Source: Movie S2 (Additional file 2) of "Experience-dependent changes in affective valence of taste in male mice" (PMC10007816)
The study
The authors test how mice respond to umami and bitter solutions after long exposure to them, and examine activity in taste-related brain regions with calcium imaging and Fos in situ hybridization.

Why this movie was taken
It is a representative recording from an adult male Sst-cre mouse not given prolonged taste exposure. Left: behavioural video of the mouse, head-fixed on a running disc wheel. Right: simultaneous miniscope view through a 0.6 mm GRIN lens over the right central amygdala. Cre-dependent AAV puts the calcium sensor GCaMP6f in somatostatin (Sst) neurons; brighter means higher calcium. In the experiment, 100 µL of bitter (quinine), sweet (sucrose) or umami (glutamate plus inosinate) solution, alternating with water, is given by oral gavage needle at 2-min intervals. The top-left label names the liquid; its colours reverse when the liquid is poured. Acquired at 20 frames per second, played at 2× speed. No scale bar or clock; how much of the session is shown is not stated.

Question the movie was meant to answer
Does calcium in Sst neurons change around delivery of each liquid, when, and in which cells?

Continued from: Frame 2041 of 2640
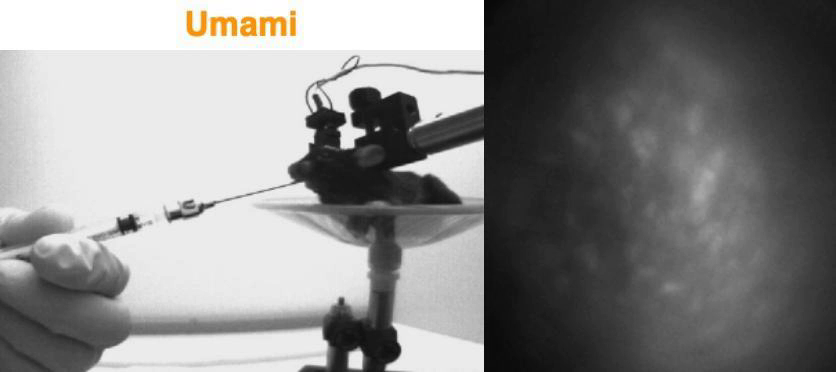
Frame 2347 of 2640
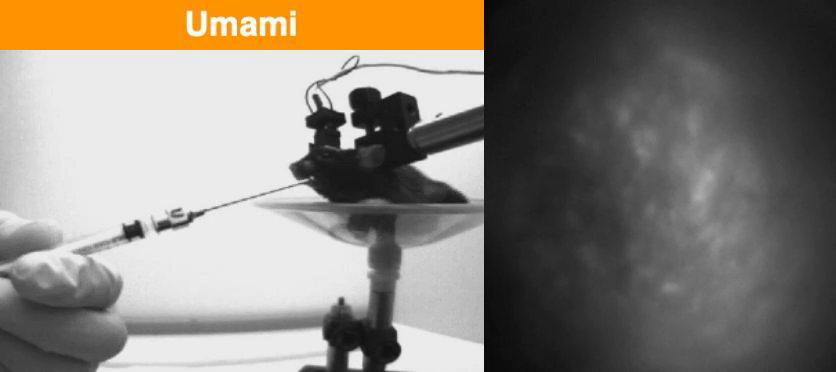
Umami recruits a group of Sst neurons within about a second of the pour, while the needle is still in the mouth. The bright-side cell of the upper group rises by about two fifths, and the central spot's lower part, the small spot at the upper group's lower tip, the upper-edge patch and a cell near the brighter edge join in, by about a fifth to a third. A faint spot at the very top of the field follows. Most fade before the plunger empties, but the patch stays raised longer.

These are largely the cells that fired with sucrose, while the main quinine cells stay near baseline. Because they share the response to two liquids mice generally find appetitive, they may carry a common taste quality, value or swallowing signal. They could equally be a group that fires together for internal reasons, since some of them also lifted weakly before sucrose.

The mouse struggles throughout the long contact before the pour with only isolated cell events, then goes nearly still just as the cells rise and moves again later. Movement and needle touch therefore explain this burst poorly, and withdrawal or relief cannot be required. Timing to the pour favours the liquid, but one trial cannot establish tuning.

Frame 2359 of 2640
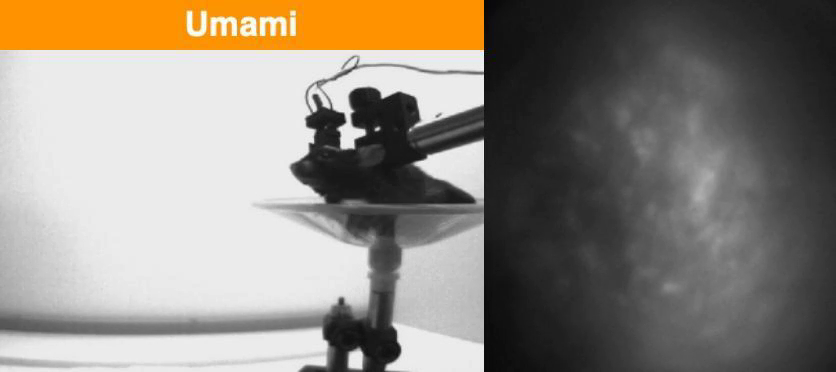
The visible Sst neurons show no new shared calcium rise as the needle leaves the mouth after umami. The burst from early in the pour has faded in most cells, and the upper group stays subdued, though the upper-edge patch remains somewhat raised. A slight gain beside the central spot at the end is no larger than flicker so far, and could be the start of a single-cell event or out-of-focus light. Loss of touch has now caused no abrupt drop after any of the four liquids, so needle contact probably does not set these cells' moment-to-moment calcium level.

The mouse extends its hindquarters as the needle pulls free, draws them in, then ends low and stretched. This brings no matching group response, which again separates posture from Sst activity.

Umami probably still coats the mouth. Cells fired after withdrawal with both quinine and sucrose, though largely different ones in each case. A repeat in the sucrose group would support a continuing response to these two liquids; its absence would leave the activity tied mainly to the pour.

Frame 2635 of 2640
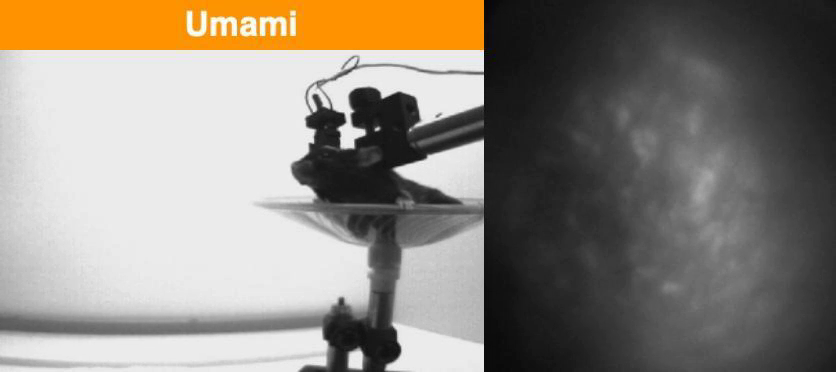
The Sst neurons do not repeat a strong group burst after umami withdrawal, but single cells keep firing one after another. A cell just above the central spot rises slightly at once, then the upper-edge patch, still raised from the pour, climbs again by more than a quarter within a second or two. Later the cell beyond the upper group's brighter side, the small spot at its lower tip and a cell beside the central spot each fire in turn, by about a tenth to a fifth. So only part of the sucrose and umami group stays active.

The strongest event comes near the end. A previously silent cell at the dimmer edge of the upper group brightens by roughly three quarters, and branching processes below it light up too. The mouse has been still for some time, and umami was given long before, so spontaneous firing fits best.

Earlier the mouse moves vigorously, and the cell beyond the upper group's brighter side fires during one such bout, as it did when the mouse struggled before water and stirred after sucrose. Movement or arousal may contribute to that cell.

Across the movie, pour-locked recruitment is clear with quinine, sucrose and umami and weak with water, on a background of isolated spontaneous bursts. Whether this is taste tuning still needs repeated, pour-aligned trials.

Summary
Sst neurons are GABAergic cells of the central amygdala. In other work, intra-oral quinine or sucrose activates more medial central amygdala neurons than water [PMC13005817]. GCaMP6f reports spiking as calcium rises that fade more slowly than they begin.

At rest, single cells burst spontaneously (61–157, 721–793, 1381–1441). Around water, one cell fired before the pour and again weakly late in it, with a diffuse glow of about four percent afterwards (175–721). Quinine recruited several cells within about a second of the pour (811–997). They stayed active through withdrawal and burst again, more widely, seconds later (997–1381). Sucrose engaged a different set: the lower central spot, an upper-edge patch and a small spot late in the pour (1465–1705), then a group burst after withdrawal (1717–1975). Umami quickly recruited largely the sucrose set (2041–2347), followed by scattered single-cell events (2347–2635).

The mouse struggled against the needle, usually before the pour, but the quinine after-burst and the umami burst came while it was nearly still. Title cards separate four clips, so frame numbers do not give elapsed session time.

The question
Yes, in part. Calcium changed around quinine, sucrose and umami in identifiable cells. Among 40 active spots, the share of time spent clearly above baseline was about 4% before and after water, but rose from about 5 to 12% with quinine, 3 to 8% with sucrose and 3 to 7% with umami.

Quinine rises began just after the pour in a middle upper-group cell, the small cell beside the central spot and two others (811–997), and outlasted delivery (1021–1381). These cells did not respond comparably to the other liquids. Sucrose cells rose later in the pour (1465–1705) and after it (1717–1975). Umami cells rose early in the pour (2041–2347) and overlapped with the sucrose cells. Water's main responder had fired before water arrived (175–349).

The timing and cell identity favour a taste-related response, but each liquid appears once, in one order, in one mouse, and spontaneous bursts occur. Swallowing, arousal and value are not separated from taste, so tuning remains unproven.

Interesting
1. *Separate cells for quinine, and shared cells for sucrose and umami.* The quinine cells stayed near baseline with the other liquids, whereas the sucrose and umami patterns resembled each other. In other work, medial central amygdala neurons sorted by dopamine receptor differ in whether sucrose or quinine excites them [PMC13616905]. Confidence is moderate that the sets differ here, but low that value or taste explains it. Repeated, counterbalanced trials with each cell tracked would test this.

2. *A bitter response that outlasts delivery.* The small quinine cell peaked seconds after the needle left and fired repeatedly, including while the mouse was still. Lingering taste or a lasting aversive state could sustain it. Confidence is high that it persisted, but low about the cause. A water rinse straight after quinine, with pupil and facial recording, would separate these.

3. *One large bright spot, at least two behaviours.* The upper end of the central spot rose with quinine, while its lower part fired before sucrose, during sucrose and umami, and fell during quinine. Neighbouring Sst cells may inhibit each other or receive different inputs. Confidence is moderate that the cells are distinct, and low about inhibition. Two-photon imaging with stimulation of single cells would check it.

